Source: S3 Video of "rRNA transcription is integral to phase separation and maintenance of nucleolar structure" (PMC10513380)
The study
The authors remove RNA polymerase I (Pol I, which transcribes ribosomal RNA) genetically in mouse embryos, or inhibit it with a drug in embryos and human induced pluripotent stem cells (hiPSCs), and examine the nucleolus.

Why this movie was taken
It follows living hiPSCs, some of which divide, without and with the Pol I inhibitor BMH-21. Left panel: control; right panel: BMH-21 (1 µM; the methods say that for live imaging it is added after the first frame). The line carries three tagged proteins, each marking one nucleolar compartment: UBF (HaloTag, grey; fibrillar center), fibrillarin FBL (GFP, green; dense fibrillar component) and NPM1 (RFP, blue; granular component). The colours are those given for the matching figure; overlapping signals can look cyan or white. Spinning-disc imaging, 60x objective; the methods give one image every 10 min for 5 h. No clock or scale bar is visible in the frames supplied.

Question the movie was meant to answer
What do the three nucleolar markers do over time, including in cells that divide, with and without the Pol I inhibitor?

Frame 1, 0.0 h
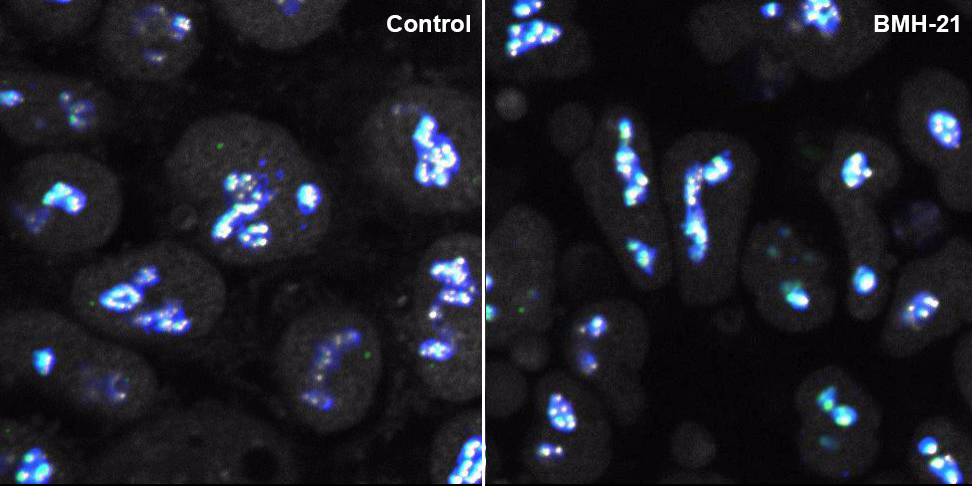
These human stem cells build ribosomes in nucleoli, layered condensates that form around ribosomal DNA. UBF binds the rDNA in the fibrillar centers, and Pol I transcribes at their edge. The new pre-rRNA moves outward through the FBL-containing dense fibrillar component, where it is modified and cleaved, into the NPM1-rich granular component, where ribosomal subunits assemble. In other cells, continuous rRNA synthesis helps hold these layers in place, and mitosis normally shuts off Pol I and dismantles the nucleolus, while UBF largely stays on the rDNA. BMH-21 intercalates into GC-rich DNA and blocks Pol I, so the experiment asks whether the layers persist, or reform after division, without transcription.

As this frame precedes drug addition, both panels should show baseline nucleoli. Most interphase nuclei hold one to several irregular, lobed nucleoli, with many UBF foci closely overlapped by FBL and embedded in NPM1, as expected if many rDNA clusters are active. Diffuse UBF signal fills the nucleoplasm. The few FBL dots outside nucleoli are probably Cajal bodies, which also contain fibrillarin. One broad, dim cell at the edge of the control field shows no nuclear outline and no nucleolus, so it is probably in mitosis. Nuclei in the drug panel already tend to be smaller and more elongated, and their nucleoli are already rounder than the controls' (median circularity 0.88 against 0.66), so those features cannot later be credited to BMH-21.

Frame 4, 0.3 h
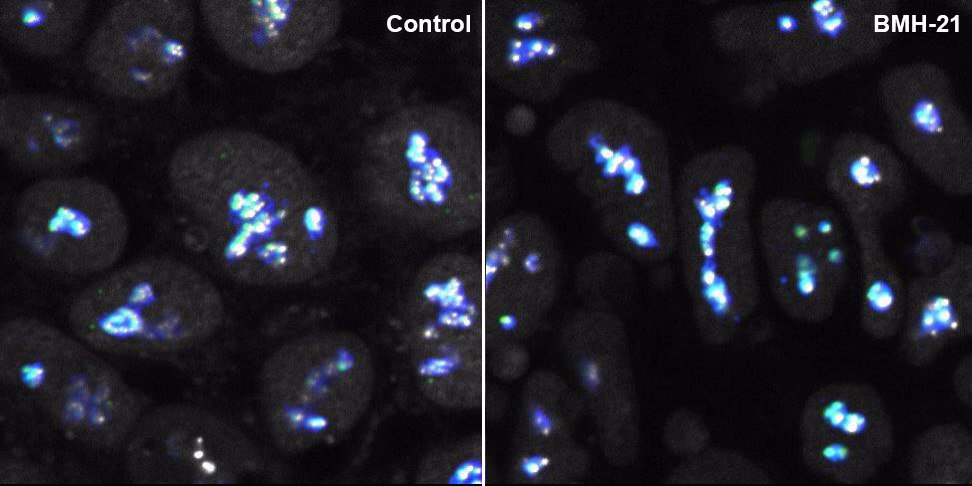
Twenty minutes in, Pol I block has not yet visibly reorganised the drug-treated nucleoli. UBF foci are about as dense, and lie about as deep within the NPM1 bodies, as before the drug, and FBL and NPM1 still overlap UBF extensively. The discrete UBF spots at the nucleolar edge in the dumbbell-shaped nucleus and its lower neighbour were already there at the start, so they are not evidence of a response. In HeLa cells, BMH-21 at 0.5 µM sends UBF and FBL into caps at the nucleolar surface (PMC10630424), so the same may follow here. The small FBL-rich bodies brightening in the nucleus beside the dumbbell could simply be moving into focus.

Control interphase nucleoli keep their lobed shapes and many fine foci. The control cell without a nuclear outline now shows a few intense UBF spots with almost no FBL or NPM1 around them, only a faint patch nearby. Its nucleolus is dismantled down to rDNA: UBF is known to stay on competent nucleolar organizers through mitosis (PMC2475583). The spots alone do not say whether its chromosomes have separated.

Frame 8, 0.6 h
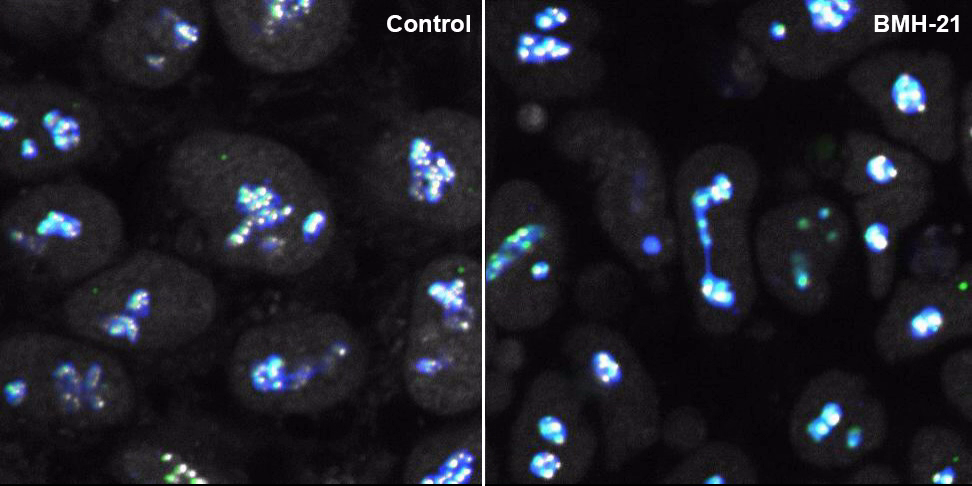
A control cell is now leaving mitosis, and FBL is the first layer to return to its rDNA. Its bare UBF spots gained FBL rims within 10–20 minutes, while faint FBL strands beside them disappeared and NPM1 remained absent around them. In other human cells Pol I restarts as anaphase gives way to telophase (PMC9606689), so new pre-rRNA is probably capturing FBL at these active clusters.

Drug-treated interphase nucleoli have changed little after about 40 minutes. On average they are only slightly less elongated, within the scatter between time points, and UBF foci have not moved toward their rims. The long beaded nucleolus has changed most, drawing toward its two ends with a thin NPM1-rich strand between them; that could be drug-induced rounding, but early mitotic disassembly could also do it. In the nucleus next to it, the nucleolus has nearly vanished, leaving faint NPM1 and one smooth NPM1 droplet in a mottled nucleoplasm. That is either a focal shift or the start of mitotic disassembly. Control interphase nucleoli stay lobed and finely dotted.

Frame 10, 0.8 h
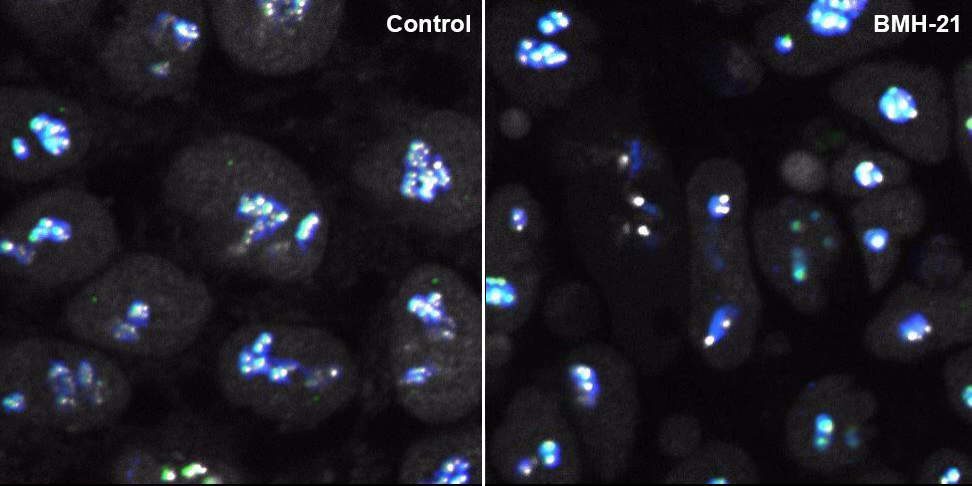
By about 50 minutes, a drug-treated cell is entering mitosis. It has lost its clear nuclear outline, and a few bright UBF foci lie next to weak NPM1 patches, as expected if UBF stays on rDNA while its nucleoplasmic pool is released as the envelope opens. Its earlier faint NPM1 was therefore probably early disassembly rather than focus. In the elongated nucleus beside it, the long nucleolus's NPM1 strand has thinned to faint remnants, leaving two small bodies with a few intense UBF spots, some at the rim. This resembles its neighbour's earlier fading, so it may be following into mitosis and is weak evidence for drug-induced caps.

Drug-treated interphase nucleoli are rounding slowly, but their UBF foci do not yet lie nearer the surface on average; only single bodies, such as one smooth NPM1 body with rim UBF spots, suggest caps.

In the control cell leaving mitosis, FBL now rims the UBF spots strongly while NPM1 forms only loose specks elsewhere, so FBL has assembled on rDNA well before NPM1. Control interphase nucleoli stay lobed and finely dotted.

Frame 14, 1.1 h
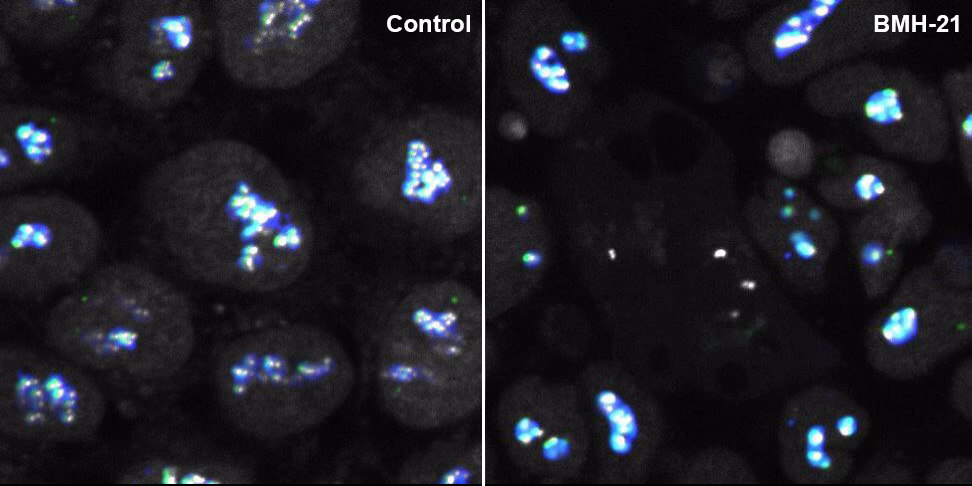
Two drug-treated cells are now in mitosis and have dismantled their nucleoli down to UBF-bound rDNA. The cell that opened its nucleus first lost its remaining NPM1 patches, and the elongated cell with the long nucleolus followed, losing its outline and most of its NPM1 within about 10 minutes. Both now show only compact, nearly bare UBF spots in a broad, dim cell area. As known from other cells, mitotic kinases probably release the outer layers while UBF stays on the rDNA. Some spots have moved, but I cannot pair them well enough to call anaphase.

Drug-treated interphase cells give evidence for a separate drug effect: NPM1 persists as smooth bodies with coarse UBF spots, and in one nucleus FBL now sits beside NPM1 instead of within it.

The control cell that left mitosis is completing the reverse process. NPM1 has begun to join its FBL/UBF bodies, 30–40 minutes after FBL did, as expected if pre-rRNA processing must advance before NPM1 can bind. Control interphase nucleoli shift but remain lobed and finely dotted.

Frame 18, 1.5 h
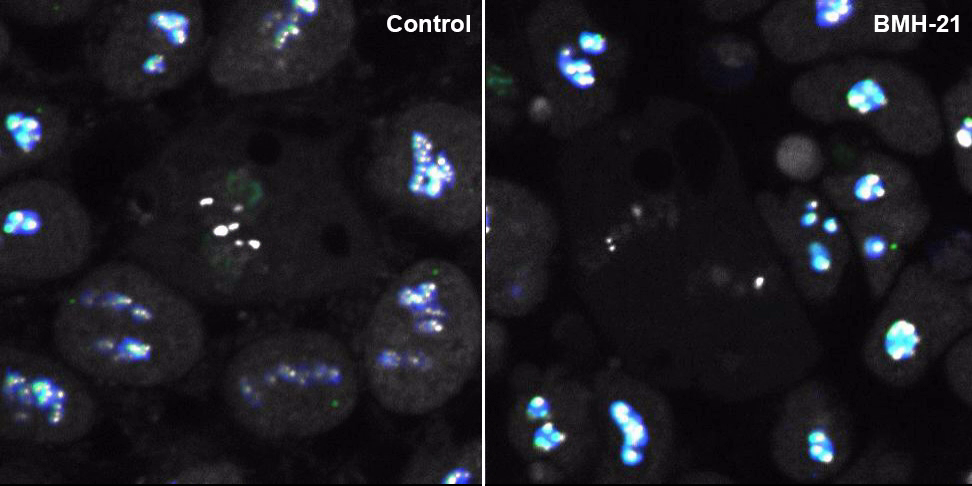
Another control cell has now entered mitosis, showing how an undrugged nucleolus comes apart. Its lobed nucleolus first lost its fine dots: within about 10 minutes, UBF gathered into a few intense foci, mostly at the edges of smoother FBL/NPM1 bodies. By the next 10 minutes, those bodies were gone and the nuclear outline lost, leaving nearly bare UBF spots. Faint FBL haze beside them may be protein moving onto chromosome surfaces. In another human line, rRNA synthesis was seen to fade gradually from interphase to metaphase (PMC9606689), so falling Pol I activity could explain this brief cap-like stage, which resembles the drug-treated interphase nucleoli.

Both drug-treated mitotic cells still lack organised NPM1 or FBL. Faint UBF haze has drawn into a narrow band in each, with the few bright spots along it, so their chromosomes are probably lining up at metaphase. Drug-treated interphase bodies remain compact, with coarse UBF spots.

The first control cell to divide has regained a nucleus holding UBF, FBL and NPM1 together, as far as it can be followed at the field's edge: one control cell takes its nucleolus apart just after another has rebuilt one.

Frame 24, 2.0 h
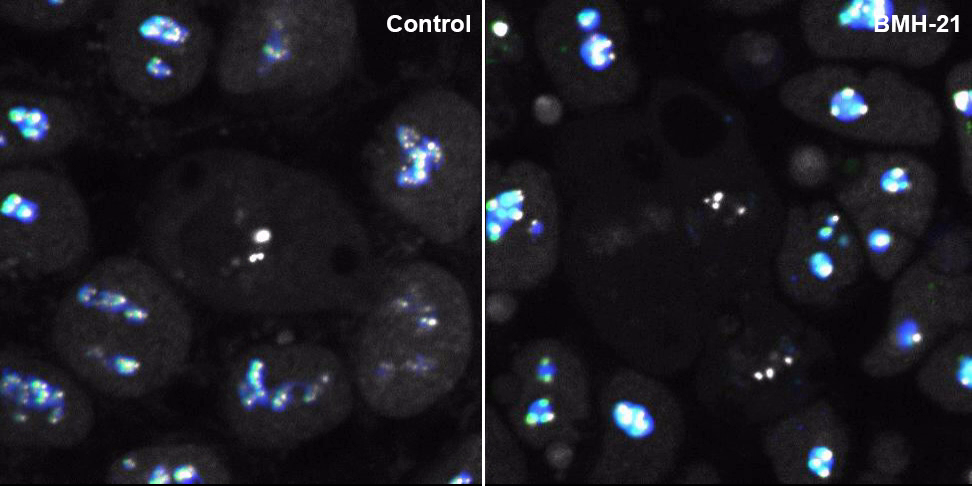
Pol I block has not stopped one drug-treated cell from segregating its rDNA. A close UBF pair became two sets of about four spots within roughly 10 minutes, far apart on either side of the pair's former position and each roughly in line. This is probably anaphase, with UBF riding on sister rDNA. Neither set has yet regained organised FBL or NPM1. The other drug-treated mitotic cell keeps a band of UBF haze, probably chromosomes still aligned. In the control mitotic cell, scattered UBF spots have drawn into a tight cluster and the FBL haze has faded, as expected if chromosomes are aligning; no separation is visible. The control cell that divided first now has thick NPM1 around its FBL/UBF bodies, so undrugged daughters can rebuild all three layers.

Drug-treated interphase cells now give clearer evidence for caps. In the horizontally elongated nucleus, a lobed nucleolus became a smooth NPM1 sphere studded with rim UBF spots. In another, FBL forms discrete caps on NPM1 bodies, some beside UBF, and a rod-like nucleolus has shortened. Silent rDNA and FBL are probably demixing from NPM1 as the condensate rounds. Control nucleoli stay lobed.

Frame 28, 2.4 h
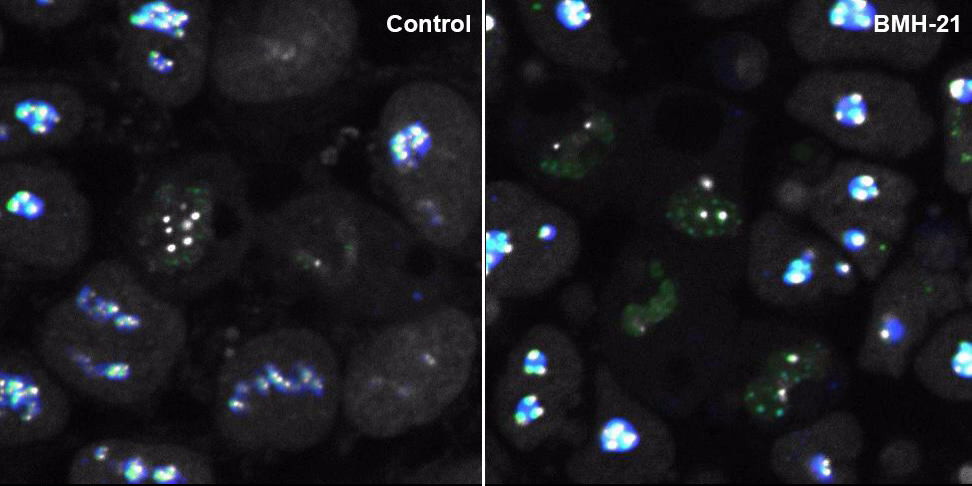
Both drug-treated mitotic cells and the control one have now separated their rDNA, and their daughters are beginning to rebuild nucleoli. The second drug-treated cell, previously only UBF haze, resolved into two distant UBF pairs, as the control cell's UBF cluster split into two spot sets. FBL then returned within about 10 minutes of visible separation in all three. In the first drug-treated pair, FBL haze over both daughters became many small puncta, mostly away from the few UBF spots; one control daughter shows similar, fainter speckles. These are probably prenucleolar bodies, which in other cells form as mitotic kinase activity falls and recycled processing factors and pre-rRNA gather on chromosomes. This early step therefore does not visibly need new Pol I activity. NPM1 has not regained an organised layer; whether FBL can merge around UBF is the next test.

In one drug-treated interphase nucleus, UBF and FBL now overlap in discrete caps around NPM1 cores, strengthening the segregation reading. Control interphase nucleoli remain finely dotted, most still lobed.

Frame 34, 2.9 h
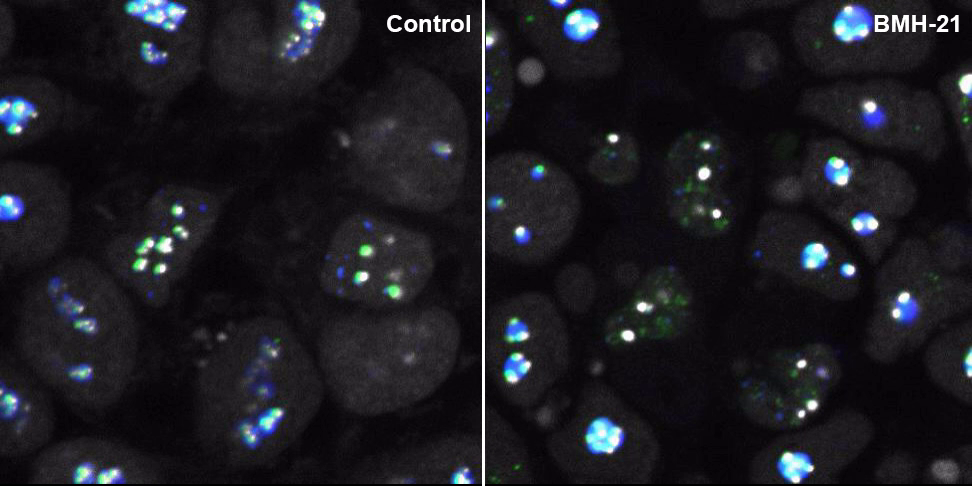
Division now separates the two conditions: control daughters rebuild an FBL layer on their rDNA, while Pol I-blocked daughters stall at scattered prenucleolar bodies. In both control daughters, FBL concentrated on or beside most UBF spots within about 10 minutes, as it did in the control cell that divided earlier. In the better-focused one, the remaining puncta first carried FBL and NPM1, then mostly NPM1 alone, and a few NPM1 patches now touch the FBL/UBF bodies. Resumed Pol I probably supplies nascent pre-rRNA that captures FBL first, with NPM1 following as processing advances.

Drug-treated daughters have regained faint nuclear outlines, but half an hour later most FBL is still in puncta away from bright, nearly bare UBF spots, and NPM1 forms only small specks. FBL signal around UBF is about a seventh of that in control daughters. At least one pair had puncta before the controls, so later mitotic exit does not explain this. FBL touches UBF in places, so slow assembly remains possible.

In drug-treated interphase nuclei, FBL and UBF still cap smooth NPM1 bodies, and UBF now lies nearer the surface on average than at the start. A few of these undivided nuclei also show small FBL puncta outside the nucleolus; some FBL may be leaving the old bodies.

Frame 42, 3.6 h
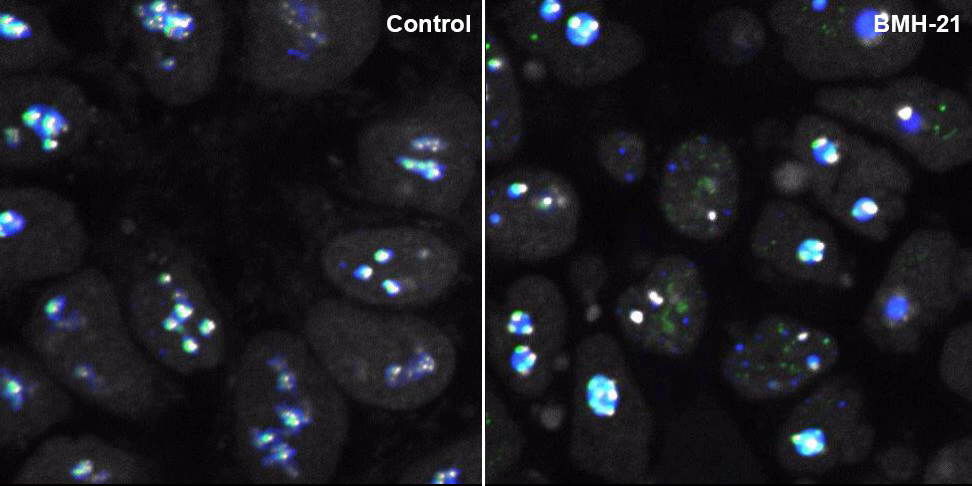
Control daughters now add the outer layer, while Pol I-blocked daughters sort the same proteins into separate bodies. In the better-focused control daughter, NPM1 wraps the FBL/UBF bodies over about 40 minutes as its free specks dwindle. In its sister, NPM1 appears between and beside bodies that draw closer together. New pre-rRNA is probably recruiting NPM1 outward from active rDNA, letting neighbouring bodies begin to coalesce.

Drug-treated daughters have larger, rounder nuclei, so they are progressing into interphase. Yet UBF remains in bright, mostly FBL-poor spots, FBL stays in puncta or loose patches elsewhere, and NPM1 specks have grown into distinct spots, only occasionally beside UBF. The proteins can therefore still condense, but apparently not as layers around silent rDNA. Slow assembly now looks less likely, though BMH-21's binding to DNA could also contribute. UBF spots missing from some daughters have probably left focus.

Drug-treated interphase nucleoli remain capped and compact, so inherited bodies survive a block that prevents rebuilding. Small FBL puncta outside them now recur in several undivided nuclei, so they may be losing some FBL; Cajal bodies could contribute.

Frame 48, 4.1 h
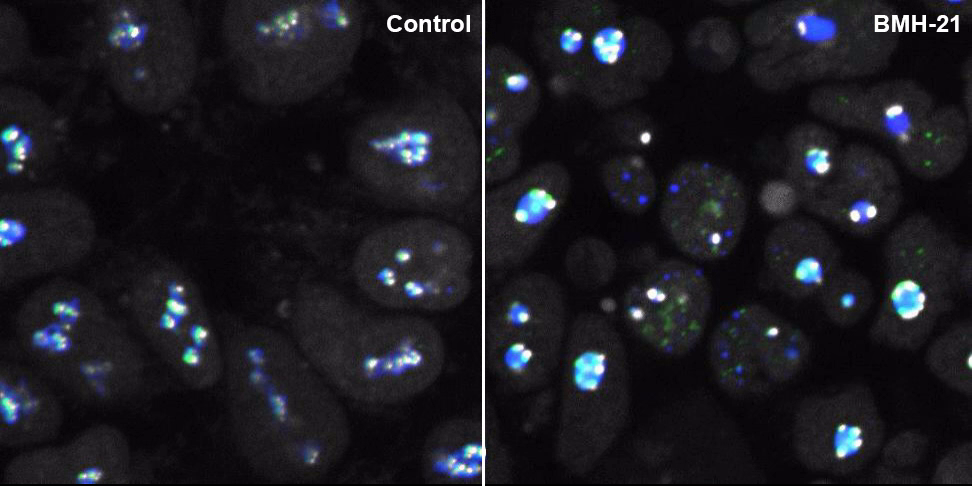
Control daughters are now developing the inside of their new nucleoli. In one, bodies that held a single compact UBF spot when FBL first returned now show closely set pairs, and NPM1 lies beside one body toward a weak neighbouring UBF focus. In its sister, the bodies gather into a row of closely spaced units joined by NPM1. Resumed Pol I is probably opening rDNA into more fibrillar centers as pre-rRNA draws the layers together, though a better focal position or rDNA replication could also split spots.

About two hours after separating their rDNA, Pol I-blocked daughters still have not rebuilt layers. UBF stays in a few dense spots with little FBL around them, and FBL puncta and NPM1 spots are scattered elsewhere. NPM1 now touches UBF in several daughters, so these two can meet without FBL, but no three-layered body forms. FBL dims in one daughter, perhaps through dispersal or focus.

In undivided drug-treated cells, better-focused nucleoli show smooth NPM1 bodies ringed by UBF, with FBL caps on some. Silent rDNA thus stays attached to inherited nucleoli, whereas daughters fail to build layered ones around it.

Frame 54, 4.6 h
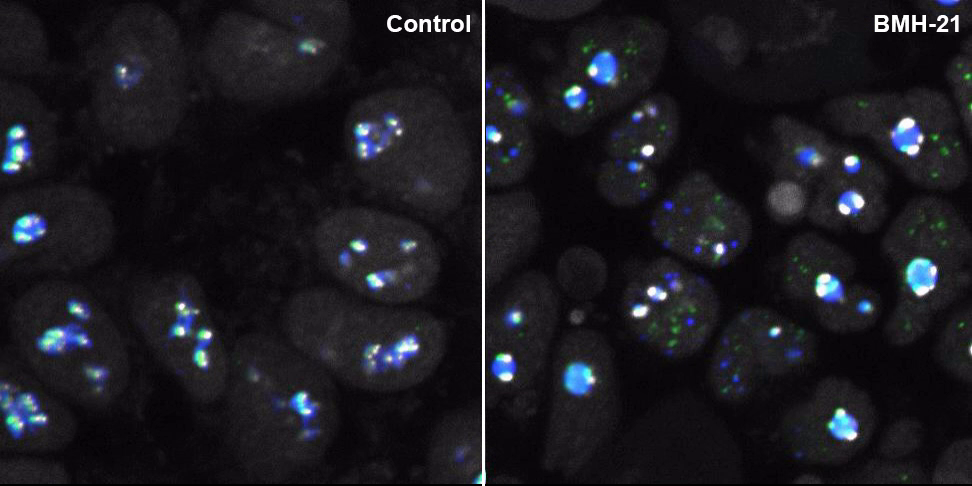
Mitosis has probably dismantled a drug-altered nucleolus in a third Pol I-blocked cell. Its large capped NPM1 body and nuclear outline vanish within about 10 minutes, leaving a few bare UBF spots in a broad, dim cell, so mitotic disassembly appears able to dissolve even these compact bodies. The spots then disappear, probably out of focus, leaving a faint UBF band that may be aligned chromosomes.

The earlier drug-treated daughters still cannot build layers: UBF stays in dense spots, and FBL remains in separate puncta. NPM1, however, now borders most UBF spots in focus and in one daughter bridges a pair of them. NPM1 can thus gather at silent rDNA with little FBL between, skipping the order seen in controls.

Most undivided drug-treated nuclei in focus now show FBL puncta outside their smooth, UBF-capped nucleoli, roughly twice as many as half an hour ago. Some FBL is probably leaving the inherited bodies, so they persist but not unchanged, though Cajal bodies or focus could contribute.

Control daughters keep FBL and NPM1 around UBF. A control interphase nucleolus shows a loop of fine UBF foci linked by NPM1, which may be remodelling or simply a different section through it.

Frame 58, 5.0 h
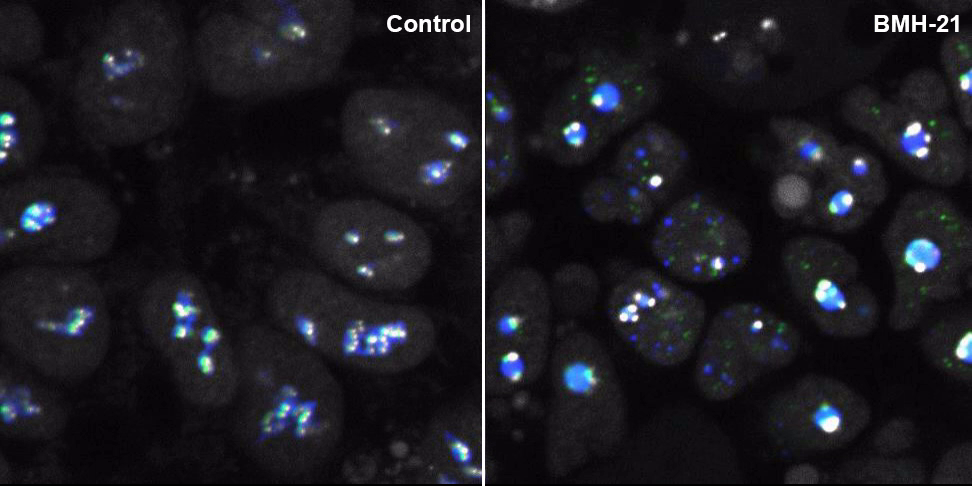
At the end of five hours, the cells show two outcomes of losing Pol I activity: inherited nucleoli persist in a segregated form, while new ones fail to assemble in layers. More than two hours after separating their rDNA, drug-treated daughters still hold UBF in dense, FBL-poor spots, with dimming FBL puncta scattered around them. NPM1 now borders every UBF spot in focus, and in one daughter clustered UBF spots sit on the surface of small NPM1-containing bodies, a miniature version of the caps in undivided cells. Silent rDNA therefore still attracts NPM1, but FBL is largely left out. Control daughters keep FBL and NPM1 together around UBF; one looks dimmer, probably through focus. Nascent pre-rRNA is probably the missing scaffold for FBL, although BMH-21's DNA binding could contribute.

In the third drug-treated mitotic cell, bare UBF spots return to view without organised FBL or NPM1. That supports retention on rDNA and loss of the capped nucleolus, but separation into daughters is unproven. Undivided drug-treated nuclei retain smooth, UBF-capped NPM1 bodies with FBL puncta outside.

The looped control nucleolus is replaced by other bodies in the same nucleus within minutes, as rotation or focus would produce.

